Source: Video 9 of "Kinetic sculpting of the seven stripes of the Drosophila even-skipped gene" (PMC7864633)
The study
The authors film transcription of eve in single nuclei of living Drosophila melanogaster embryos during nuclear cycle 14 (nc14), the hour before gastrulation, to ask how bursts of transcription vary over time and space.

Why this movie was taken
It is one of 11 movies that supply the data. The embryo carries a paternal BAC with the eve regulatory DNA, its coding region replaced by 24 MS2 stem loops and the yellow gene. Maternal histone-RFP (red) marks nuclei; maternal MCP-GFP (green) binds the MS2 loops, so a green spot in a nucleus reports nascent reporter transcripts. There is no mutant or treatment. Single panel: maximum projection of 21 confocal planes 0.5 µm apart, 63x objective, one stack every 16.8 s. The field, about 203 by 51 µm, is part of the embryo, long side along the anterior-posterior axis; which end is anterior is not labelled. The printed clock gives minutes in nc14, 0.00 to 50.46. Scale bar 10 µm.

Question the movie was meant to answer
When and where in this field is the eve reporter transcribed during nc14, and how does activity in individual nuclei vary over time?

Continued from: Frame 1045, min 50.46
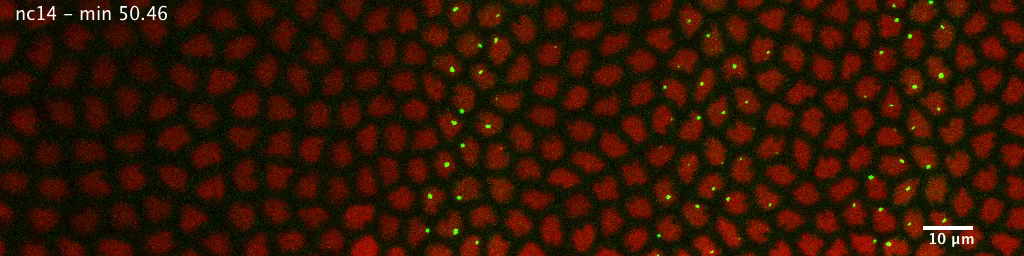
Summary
The syncytial embryo positions eve transcription by combining shared regulatory inputs with intermittent firing at each locus. It completes mitosis by about 3 min with the reporter undetectable. Single nuclei then light up, one already at 3.8 min and about a dozen by 5.2. Recruitment builds a broad active group around the middle by 13 min, plus scattered activity toward the scale-bar end. From about 15 min, nuclei in the gaps go dark while others join clusters, leaving three bands by 24 min; the middle group narrows from about 42 to 21 µm. Local gap repressors probably keep the gaps off, but none is labelled here. From about 8 to 40 min the nuclei move little, so the bands are refined by loci switching on and off; later the tissue also slides. Within bands, loci brighten, fade and refire over minutes as polymerase loading changes. By 50 min the bands are narrow, the far end is still silent, and nuclei across the field have become angular, probably with late cellularization.

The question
The reporter is transcribed from about 4–5 min to the end. Activity is scattered at 5.51, broad at 13.63 and in three bands at 30.74 and 50.46, unevenly spaced: about 54 and 40 µm apart at 30.74, and 49 and 38 µm near the end. The far end stays silent apart from faint specks that drift relative to the nuclei. The movie answers when and where clearly, within detection limits. It answers variation in single nuclei partly. Loci pulse out of step: a border nucleus goes dark at 9.28 and refires by 12.76, and neighbours show opposite trends at 37–40 min. Some band loci stay bright instead. Burst frequency, size and duration need quantified traces, because overlapping transcripts hide short pauses. The field alone does not name the stripes, but the authors' animation of this dataset gives the bands the first three of their seven stripe colours, so they are most likely stripes 1–3 with the far end anterior.

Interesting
1. Bands shift across nuclei toward the far end. The scale-bar band moves about 5 µm and the second band about 3 µm at 24–31 min; by 50 min they have moved about 13 and 10 µm relative to their nuclei, which slide the other way after 40 min. In other embryos, anterior nuclei flow toward mid-embryo while stripes shift anteriorly across them [PMC1794437]. Moving repressor boundaries could cause this. I am confident of the shift, less of its cause. Test: track nuclei while imaging live gap-protein reporters.

2. An abnormal nucleus, probably fused sisters, first fires at 11.6, later than many others, goes dark by about 15 and has no dot at 30.74. Division errors may delay activation, but its place at the active group's border, which also lights late and is then lost, could explain this. Confidence is low, from one nucleus. Test: induce such errors inside bands, measure DNA content and compare onset times.

3. Nuclei turn angular from about 47 min, even where eve is off. Microtubule forces on growing envelopes are a likely cause. I am confident of the change and moderately of the cause. Test: label lamin and acutely depolymerise microtubules.

